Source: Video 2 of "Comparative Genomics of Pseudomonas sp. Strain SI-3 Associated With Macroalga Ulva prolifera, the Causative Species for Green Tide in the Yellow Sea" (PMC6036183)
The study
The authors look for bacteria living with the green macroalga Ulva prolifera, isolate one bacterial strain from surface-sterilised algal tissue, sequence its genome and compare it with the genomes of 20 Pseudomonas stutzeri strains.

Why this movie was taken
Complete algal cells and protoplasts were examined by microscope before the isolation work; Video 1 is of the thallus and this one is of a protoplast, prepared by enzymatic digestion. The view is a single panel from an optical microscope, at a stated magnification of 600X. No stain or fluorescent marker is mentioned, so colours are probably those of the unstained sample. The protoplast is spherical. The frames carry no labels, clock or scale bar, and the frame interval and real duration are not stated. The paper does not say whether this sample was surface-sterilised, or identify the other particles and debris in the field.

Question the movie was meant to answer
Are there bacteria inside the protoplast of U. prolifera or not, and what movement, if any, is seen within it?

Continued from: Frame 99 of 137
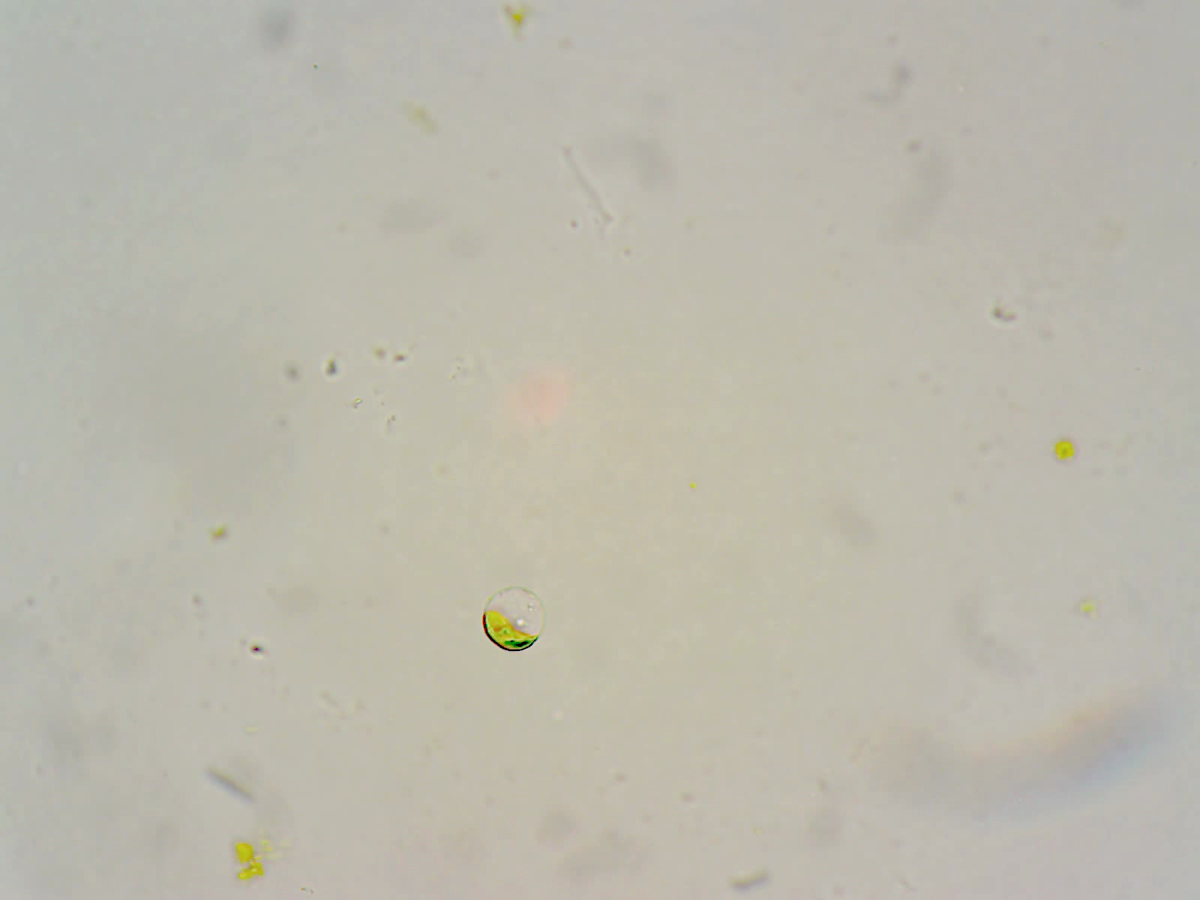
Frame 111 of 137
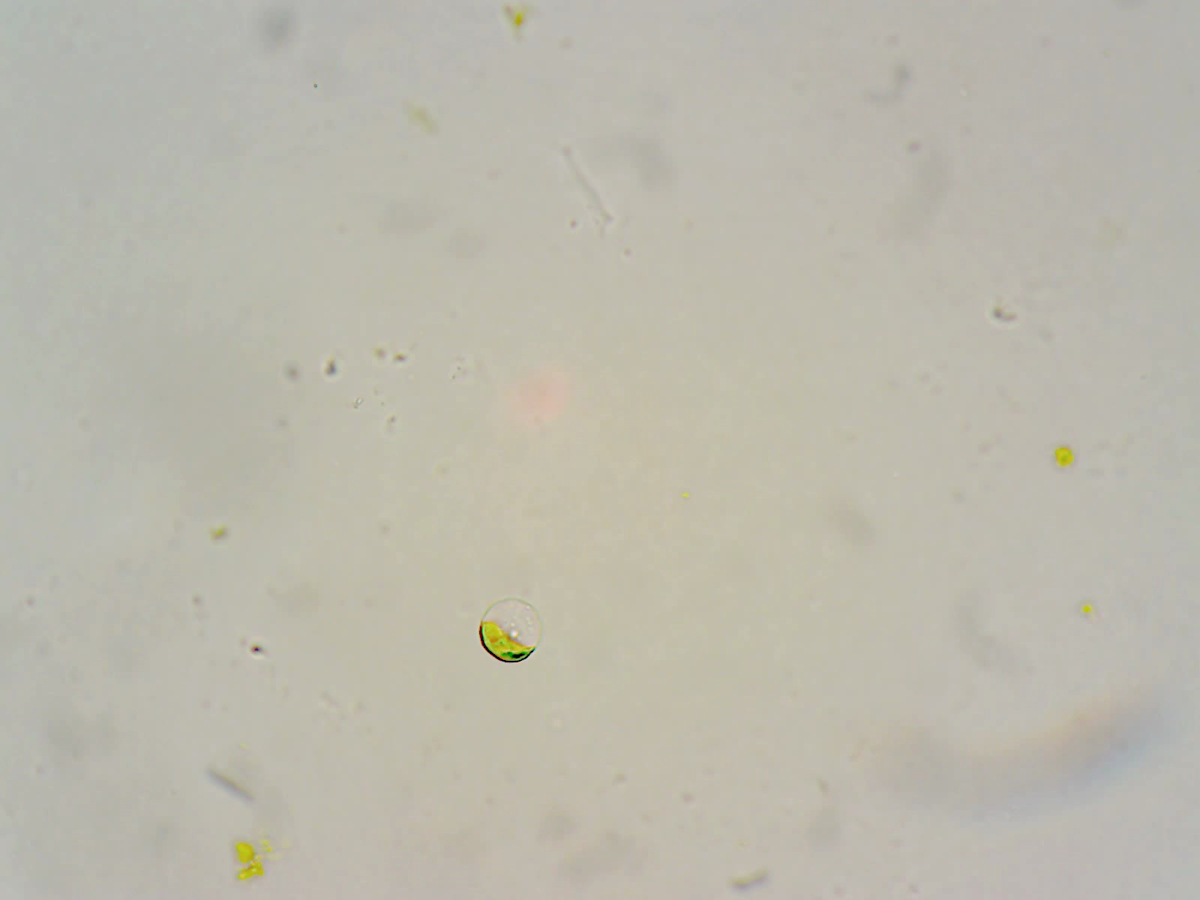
The bright body edges back toward the chloroplast's raised flank by nearly 5% of the cell's diameter, after wandering up to about 6% on the way. The shift stands clear of the roughly 1% frame-to-frame uncertainty, but it is slow and indirect and again gives no sign of a sustained run. It fits slow Brownian wandering near the plastid or slack cytoplasmic tethering.

The smaller inclusions spread more widely: the close dark-edged group gives way to separate bright dots, some between the body and the far membrane and others along the side away from the raised flank. Independent jostling in vacuolar sap, with some particles changing depth, would produce this scatter; a shared stream should have carried them along a common path. Their identity as bacteria remains unproven.

The intact protoplast drifts about 20% of its diameter without clear rotation. A free pigmented clump moves in a similar direction but only about half as far, as expected if slow flow in the medium varies with depth or distance from the glass.

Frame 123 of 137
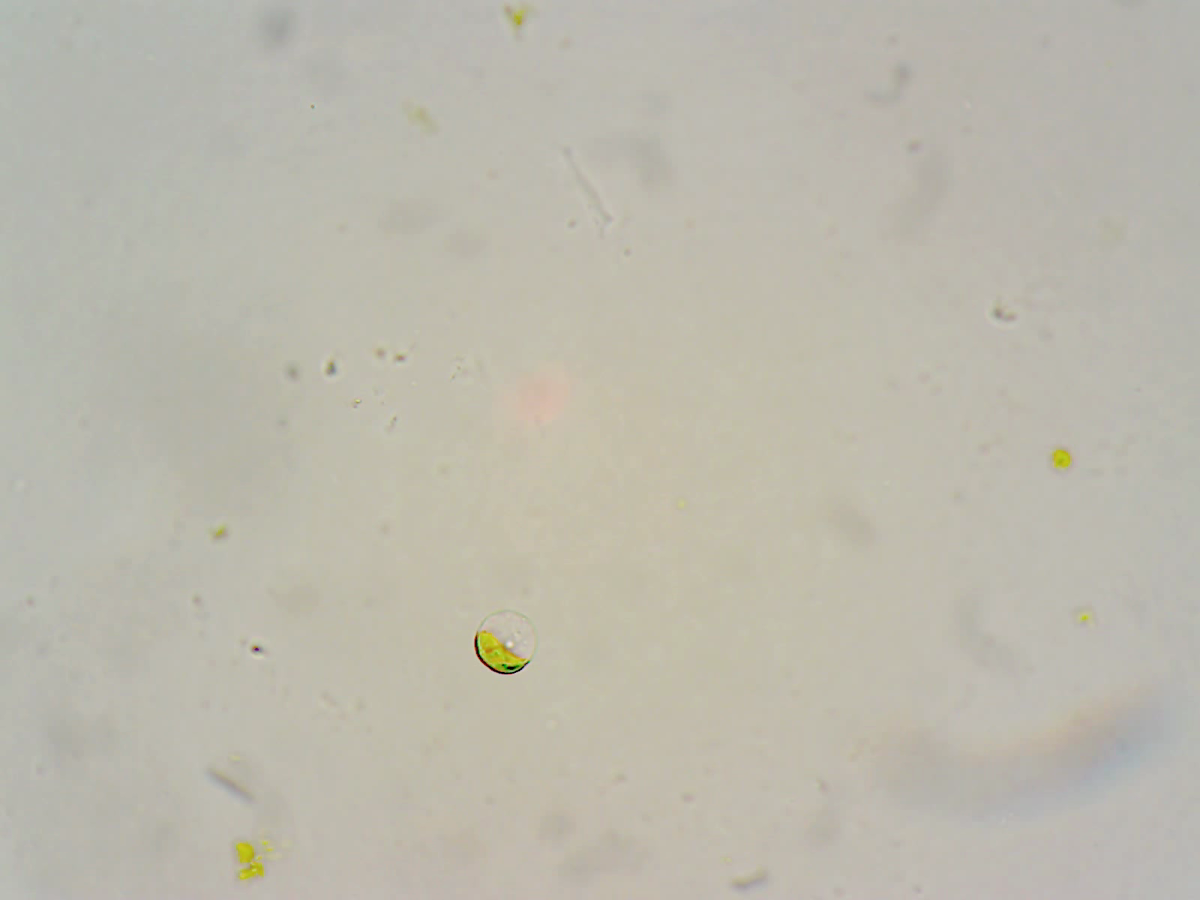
The bright body still lingers near the chloroplast's inner edge. It moves out about 4% of the cell's diameter, away from the raised flank, by frame 120 and then returns, ending within 1–2% of where it began. Going out and coming back remains consistent with slow Brownian wandering or a slack cytoplasmic tether, and gives no directed run.

The plastid keeps its place against the membrane, but its pigmented face broadens, its inner rim looks straighter and the dense patch at its base is clearly smaller. The protoplast is probably rolling slowly, bringing more of the plastid's face into view, though a focus change could contribute. Several smaller inclusions stay visible as separate bright dots for much of the interval, jittering independently; they look faint at its end, which is probably a passing change in focus or sharpness. They remain unidentified.

The intact protoplast drifts about 20% of its diameter and turns only two or three degrees in the plane of view. Three free pigmented particles move in a similar direction but by shorter and differing distances, again suggesting slow flow in the medium that varies across or through the sample.

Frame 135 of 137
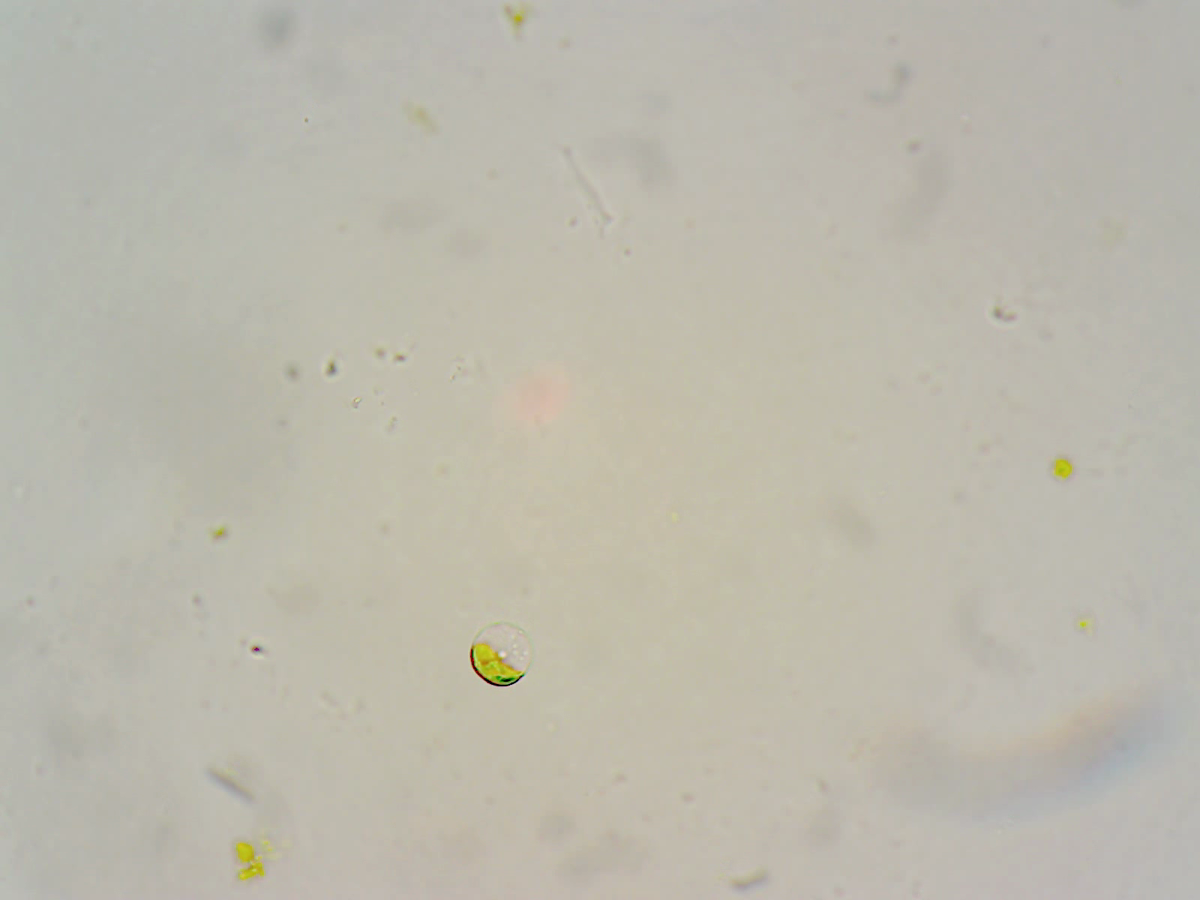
The bright body drifts back toward the chloroplast's raised flank by about 5% of the cell's diameter and ends against, or over, the plastid's inner rim. This modest return still suits slow Brownian wandering near the plastid, or a slack cytoplasmic tether. The rim looks stepped again, so its straightening was at least partly a passing effect of focus or overlap, but the plastid's dense patch stays small and its pigmented face broad, so the slow roll has not reversed.

The smaller inclusions have regained contrast as a loose group of bright dots between the body and the membrane away from the raised flank, and some can be followed through most of the interval, wandering independently. Their faintness did not mean they were lost.

The intact protoplast drifts about 20% of its diameter, while free particles move broadly the same way by differing distances, as in a nonuniform flow. Near the movie's end, mobile particles within the cell's outline are well supported and their motion looks mostly passive. No swimming run has been seen, and whether they are bacteria, granules or droplets remains open.

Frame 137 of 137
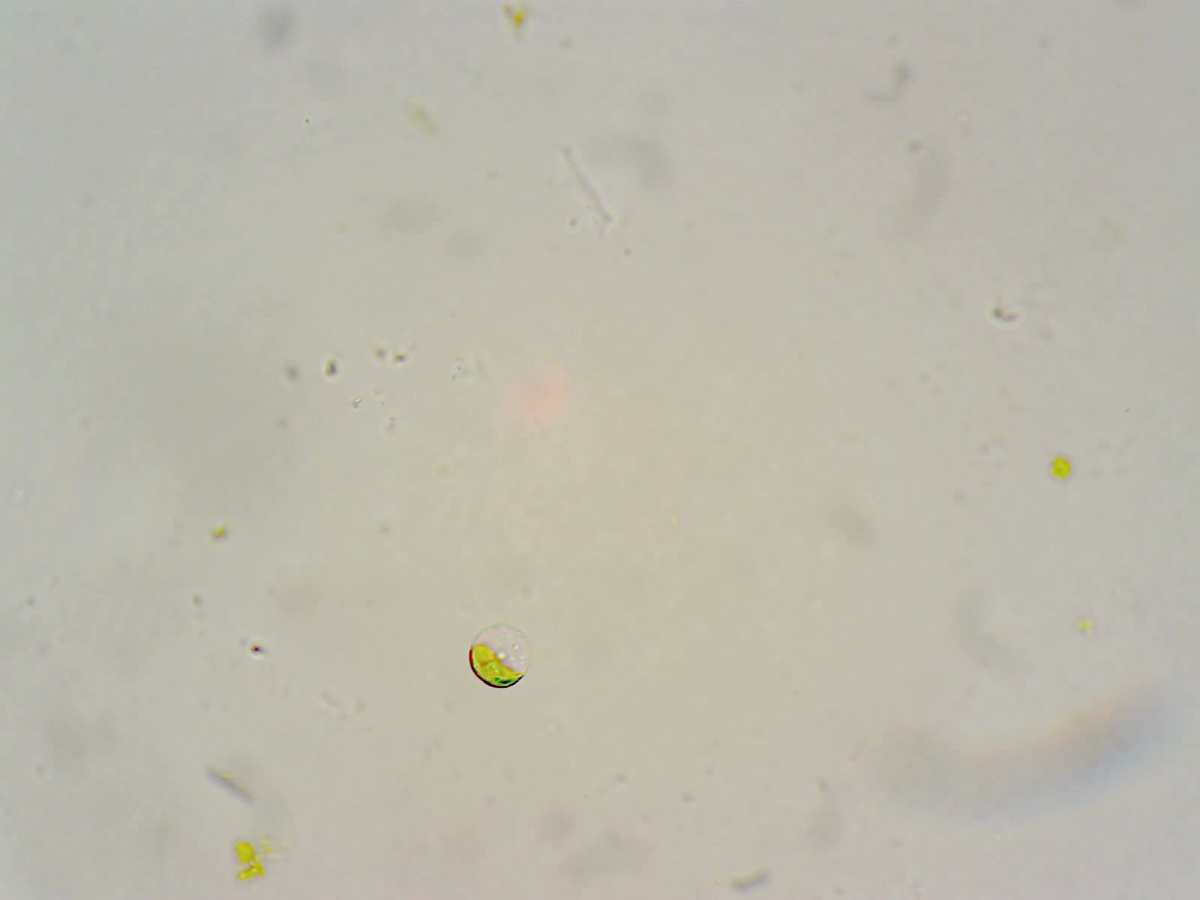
The bright body ends the movie lingering beside the chloroplast's inner rim: it and the plastid move together with the drifting protoplast by about 3% of the cell's diameter, with no clear step of its own. The smaller inclusions look slightly different, with one bright dot standing out among fainter ones, a change close to flicker.

Over the whole movie, the cell has drifted nearly two of its own diameters while the bright body stayed with it, and free particles outside moved by different distances. The body is therefore very probably inside the protoplast, or at least held to it. So are the smaller dots, several of which could be followed for ten or more frames within the drifting outline. Their paths double back, and they move more per frame than the body, as smaller particles do in Brownian motion; no sustained streaming or swimming is seen.

One small inclusion beside the membrane opposite the plastid is the exception: it stayed there throughout, turning with the plastid by about a dozen degrees as the whole cell slowly rotated. It is probably held in peripheral cytoplasm, and its steadiness shows that the others truly move. Non-swimming bacteria would look the same as granules or droplets, so bacterial identity would need something like a DNA stain or a specific probe.

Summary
An *Ulva prolifera* cell freed from its wall rounds up under membrane tension, its plasma membrane now the only outer barrier. Its membrane stayed round and unbroken and its diameter steady from frame 1 to 137, so it was probably near osmotic balance. The single chloroplast stayed cupped against one side, while the clear remainder is probably mostly vacuole.

Within that space, a bright refractile body wandered near the plastid. It moved into the cup's hollow by frame 25, reached the plastid's edge near frame 36 and came partly back, stepped back again at frame 50, stayed within a few percent of the cell's diameter through frame 74, slid along the plastid to about frame 82, and returned toward the raised flank by frame 135. Smaller inclusions moved independently and farther per frame, often changing contrast as if bobbing through focus. Brownian motion in fluid explains this most simply. One small inclusion beside the membrane opposite the plastid did not join in and stayed put throughout.

The whole protoplast drifted nearly two diameters, probably carried by the medium. It also turned slowly, about 5° one way over the first 20 frames and then some 13° the other way by the end, carrying the plastid and the fixed inclusion together. The frame interval is unknown, so no speeds can be given.

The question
The movie answers the question partly. It shows mobile particles within the protoplast's outline: the bright body changes position relative to the chloroplast between frames 1, 36, 50 and 82, yet travels with the cell to frame 137. It is therefore very probably inside, or at least held to the cell. So, probably, are the smaller dots, several of which can be followed for ten or more frames within the drifting outline. The fixed inclusion shows that their motion is not an effect of drift or rotation.

Their movement is irregular and doubles back, with no sustained streaming or swimming run seen, although a brief run by a dot that was lost from view cannot be excluded. The movie does not show that they are bacteria: granules, lipid droplets and non-swimming bacteria would look alike without a stain. In the companion movie of the intact thallus, an arrow-marked cell holds similar small shifting dots, so digestion alone probably does not create them. In another green seaweed, *Bryopsis*, a bacterial RNA probe did reveal bacteria in the cytoplasm, including the layer next to the vacuole (PMC3196581), and the same test would settle identity here.

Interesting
The bright body's spread grew in proportion to elapsed frames for about 20 frames, as free diffusion would, then levelled off at about a tenth of the cell's diameter. It may be tethered by cytoplasm or confined near the plastid, or a single track may be too short to tell. Dark specks also repeatedly lay against it in the first half of the movie, through loose association or overlap. Confidence is high in the wandering and low in the limit. Tracking at a known frame rate, with and without actin disruption, would distinguish these; lipid and DNA dyes would help identify the body.

Within one cell, some inclusions roam while another stays beside the membrane. This suggests two compartments, fluid sap and a thin peripheral cytoplasm that holds particles. Confidence is moderate. A dye marking the vacuole membrane would show on which side each particle lies.

The plastid's dense basal patch shrank and its pigmented face broadened, mostly after about frame 70. Because the plastid and fixed inclusion also turned together, slow rolling of the whole cell is the likeliest cause, with some contribution from focus; plastid reshaping is possible but not needed. Chlorophyll-fluorescence z-stacks would separate these.

